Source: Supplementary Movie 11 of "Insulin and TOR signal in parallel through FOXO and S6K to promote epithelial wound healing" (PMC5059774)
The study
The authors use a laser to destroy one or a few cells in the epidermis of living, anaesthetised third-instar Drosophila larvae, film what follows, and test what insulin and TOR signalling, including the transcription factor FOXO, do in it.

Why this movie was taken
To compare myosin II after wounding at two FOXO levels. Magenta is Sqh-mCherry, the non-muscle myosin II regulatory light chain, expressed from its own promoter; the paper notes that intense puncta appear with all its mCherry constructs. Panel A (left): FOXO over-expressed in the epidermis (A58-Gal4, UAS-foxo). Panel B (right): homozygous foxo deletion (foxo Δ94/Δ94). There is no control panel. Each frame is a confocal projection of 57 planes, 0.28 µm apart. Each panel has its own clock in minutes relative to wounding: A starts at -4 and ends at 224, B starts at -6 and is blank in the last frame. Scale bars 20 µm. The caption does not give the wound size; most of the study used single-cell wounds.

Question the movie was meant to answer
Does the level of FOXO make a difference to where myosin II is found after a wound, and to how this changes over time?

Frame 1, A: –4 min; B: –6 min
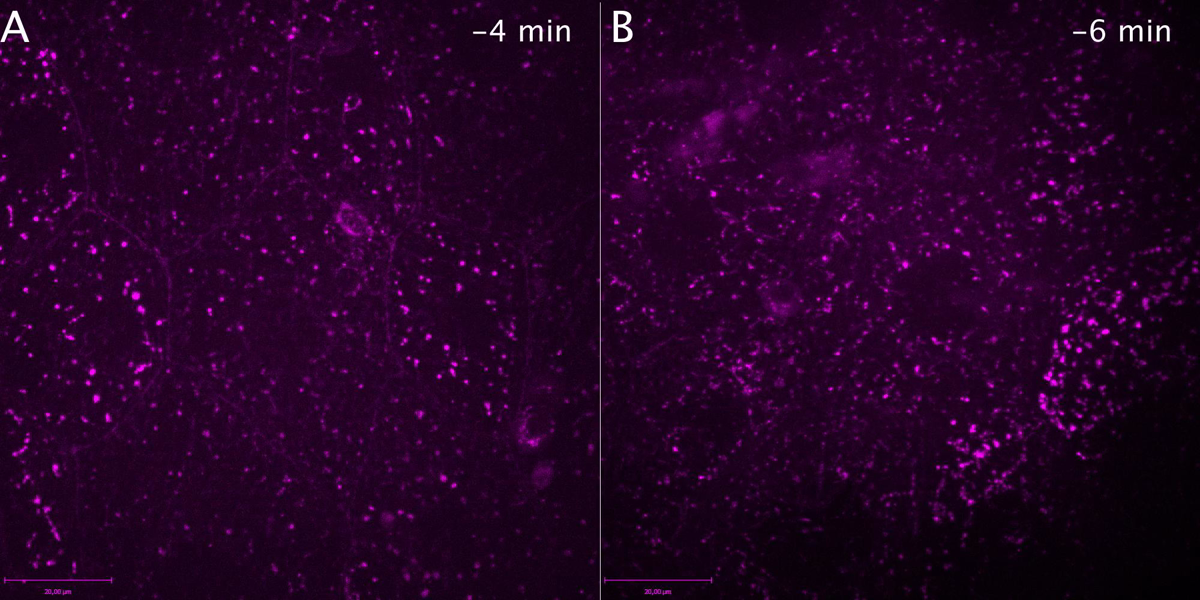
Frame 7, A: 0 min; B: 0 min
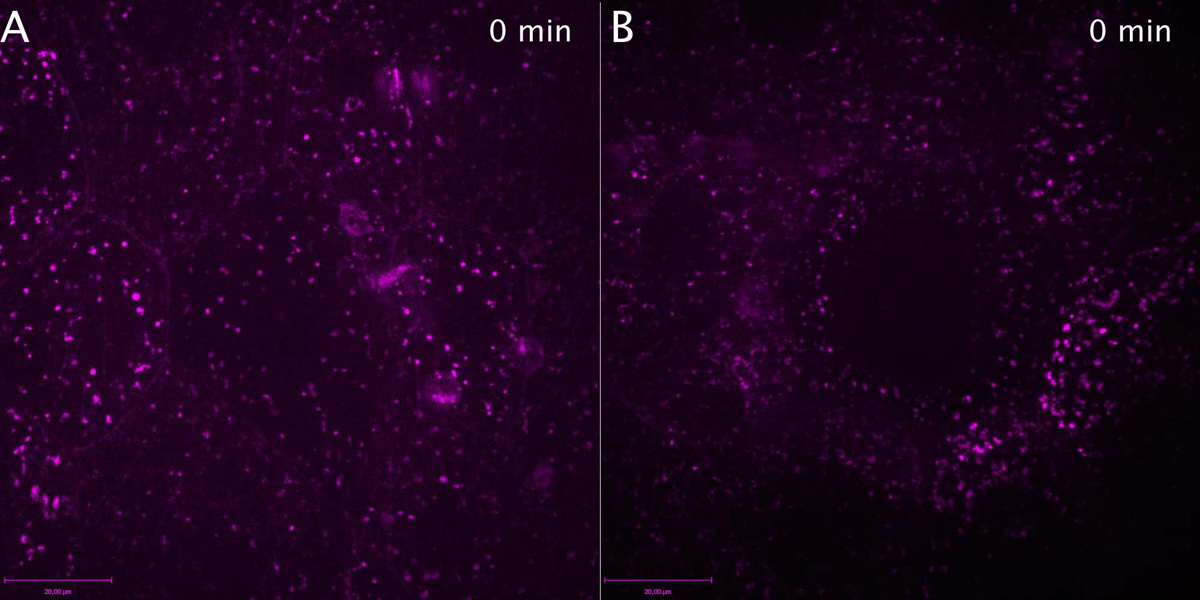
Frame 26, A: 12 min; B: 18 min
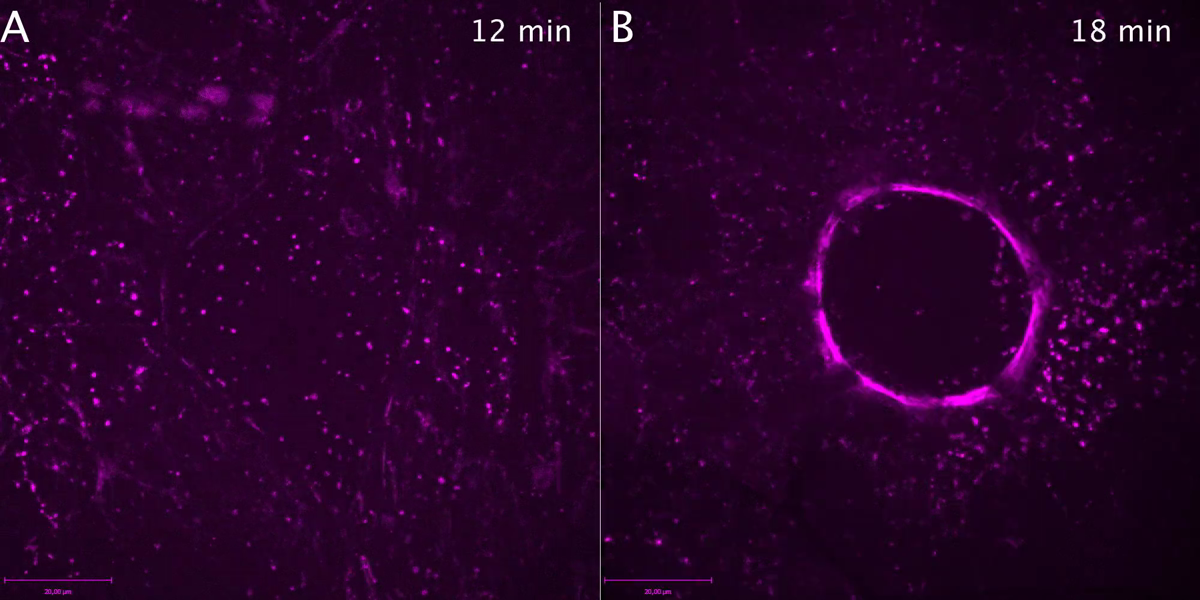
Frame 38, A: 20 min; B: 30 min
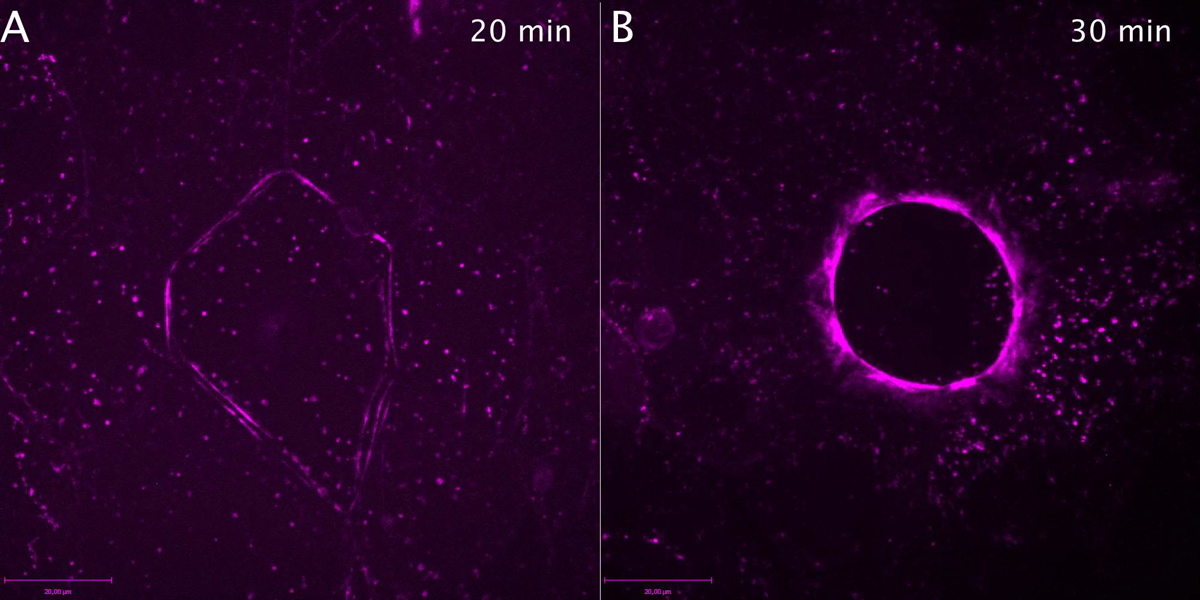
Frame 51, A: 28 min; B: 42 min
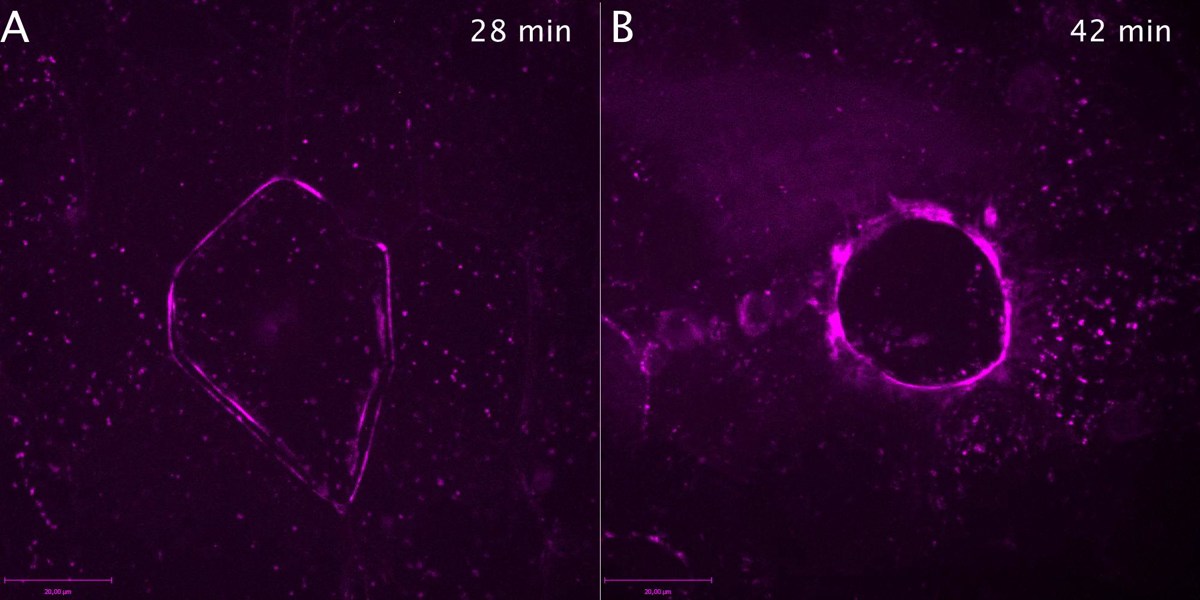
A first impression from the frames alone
The myosin-poor stretch of wound edge lies where a small ring-like body sat before wounding. Seen: a ring-like body about 6-7 µm across is present at -4 min and holds its place to 12 min, with a faint trace at 20 min. When the myosin outline appears, its main gap falls at this spot. A round, hemocyte-like cell occupies almost the same place at 32 min. By 48 min only a thin thread crosses this side. The notes read the gap as one neighbour recruiting poorly. Inference: a pre-existing structure (resident hemocyte, sensory cell or gland cell, perhaps a local basement-membrane feature) may block or dilute cable assembly here, or offer a docking site. If so, the gap in A need not be due to FOXO. One coincidence in one wound could be chance.

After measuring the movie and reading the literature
A cell-like ring beside a myosin-poor wound edge
In one wound in a fly larva with extra FOXO, a small ring-shaped body sat where the contractile myosin rim later stayed thinnest, but similar thin stretches appeared in both control wounds examined with no such body seen there, so one wound cannot show that the body caused the gap.

The test that the reader's idea needs, several wounds with and without a body at the edge, cannot be run: there is one such wound. No membrane marker or depth is available either.

What is seen is real. In the wound with extra FOXO, a ring about 6 µm across moves with the tissue to within 2 pixels from -4 to 16 min and stands above random patches until 20 min. When myosin appears, the edge curves along the wound-facing side of the ring as a faint line; the curve outlasts the ring and straightens by 44 min. Ring and edge touched, or lay very close in projection. One similar body far from the wound faded more slowly and was visible at 52 min, so the first was probably lost rather than merely bleached. The edge there was already weak at 20 min, at roughly a third to a half of the median. It fell to about a tenth, over 12-15 µm, after the ring had gone. That is twice the ring's width and, judging from border lines near both ends, most of one neighbour's side (inference). Because the ring's own rim adds signal, this timing neither proves nor excludes an early effect of the body.

Whether the body caused the gap is untested. Against it, 2 of 2 control wounds have gaps: an 8 µm window falls to 0.18 of the median in the single-cell control (Movie 2) and to 0.08-0.09 in the multi-cell control (Movie 1), with no ring visible there beforehand. In Supplementary Fig. 3D, 2 of 2 rings on the edge lie over an unbroken cable. These are weak counterexamples, because neither ring is seen there before wounding and that wound was made by nuclear ablation. In favour of something local, the gap in the FOXO wound lasts over half an hour, while that in Movie 2 recovers within minutes. The cells over the gap at 32 min are there at one time point only, in a passing stream.

The paper shows this wound in Fig. 9c and calls such cables less pronounced, without measuring variation along the edge. The nearest opened paper, a review, calls pinch-wound cables in larvae discontinuous and laser-wound cables continuous. What remains new is one coincidence. Chance overlap of an attached cell and a patchy cable is the likeliest reading, at about 55%; a small cell set in the border, whose loss weakened that side, stays open. A single gap should not be credited to FOXO on this evidence, though the foxo-null panel was milder (0.30-0.42).

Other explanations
1. The body locally prevented or diluted cable assembly (first reader's reading), about 15%. For: position; the edge skirts the ring and is already weak there at 16-20 min. Against: the bare stretch is about twice the ring's width and persists after its loss; 2 of 2 control wounds have gaps without a body; rings in Supp. Fig. 3D leave the cable intact (arrived or appeared after wounding).
2. The body was a small cell or membrane ring set in the epithelial border, which held the border bent and was lost or damaged, leaving a weak side, about 20%. For: it keeps still with the tissue, the edge follows its rim, and the dent straightens after it vanishes while the distant body persists. Against: no membrane or cadherin marker and no depth; ordinary tightening of a bent border would look the same.
3. Projection or tracing artefact, about 5%. Against: neighbouring stretches stay bright and sharp in the same images, and the thin thread is seen by eye from 44 to 56 min.
4. A docking site for later hemocytes, about 5%. They overlie the gap at 1 time point, during streams of cells over the upper side; not quantified.
Separate question: extra FOXO as cause of the gap is not testable here (1 wound per genotype). The 2 controls have gaps; the foxo-null panel B had minima of 0.30-0.42, milder than A, which is compatible with a FOXO effect.

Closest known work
Nearest: PMC6352908 (review, opened): states that the actin cable after pinch wounds in larvae is discontinuous (citing Brock et al. 2012) but that a continuous cable was observed after laser wounds (citing the source). Same: patchy larval cable. Differs: no link with local bodies. Left as new: only the single coincidence of a pre-wound body, a dent and a gap, and gaps in laser wounds described as continuous.
PMC5059774 (source, opened): same wound; cable less pronounced with extra FOXO; nothing found on where along the edge it fails.
PMC8728012 (opened): hemocytes are captured by adhesion at larval wounds and also adhere in sessile compartments. Differs: no effect on the epidermal cable in the passages read.
PMC5537569 and PMC4357286 (search abstracts only, not opened): hemocytes near sensory neurons and in sessile clusters.

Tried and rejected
Automated gap length at 32 min and edge radius at 24, 32 and 40 min are spoiled by hemocytes or a shortcut of the trace and were not relied on. At 16-20 min the trace slips at the sharp lower tip, so my earlier statement that the gap was not the weakest part of the edge then is withdrawn. A hand-drawn edge at 16-20 min that separates ring rim from cable was not made. Template matching of the ring fails from 20 min (correlation 0.44). Finding the pre-wound border beside the ring was inconclusive because of puncta. First micrometre values for Movies 1 and 2 used wrong scales; corrected in checks (3.6 and 3.7 px per µm). The trace at 9 min in Movie 2 (ratio 0.00) was judged off the edge and discarded. A small nucleus over a border in Movie 2 panel A looked like an analogue, but that panel has no myosin channel. Depth cannot be tested from projections.

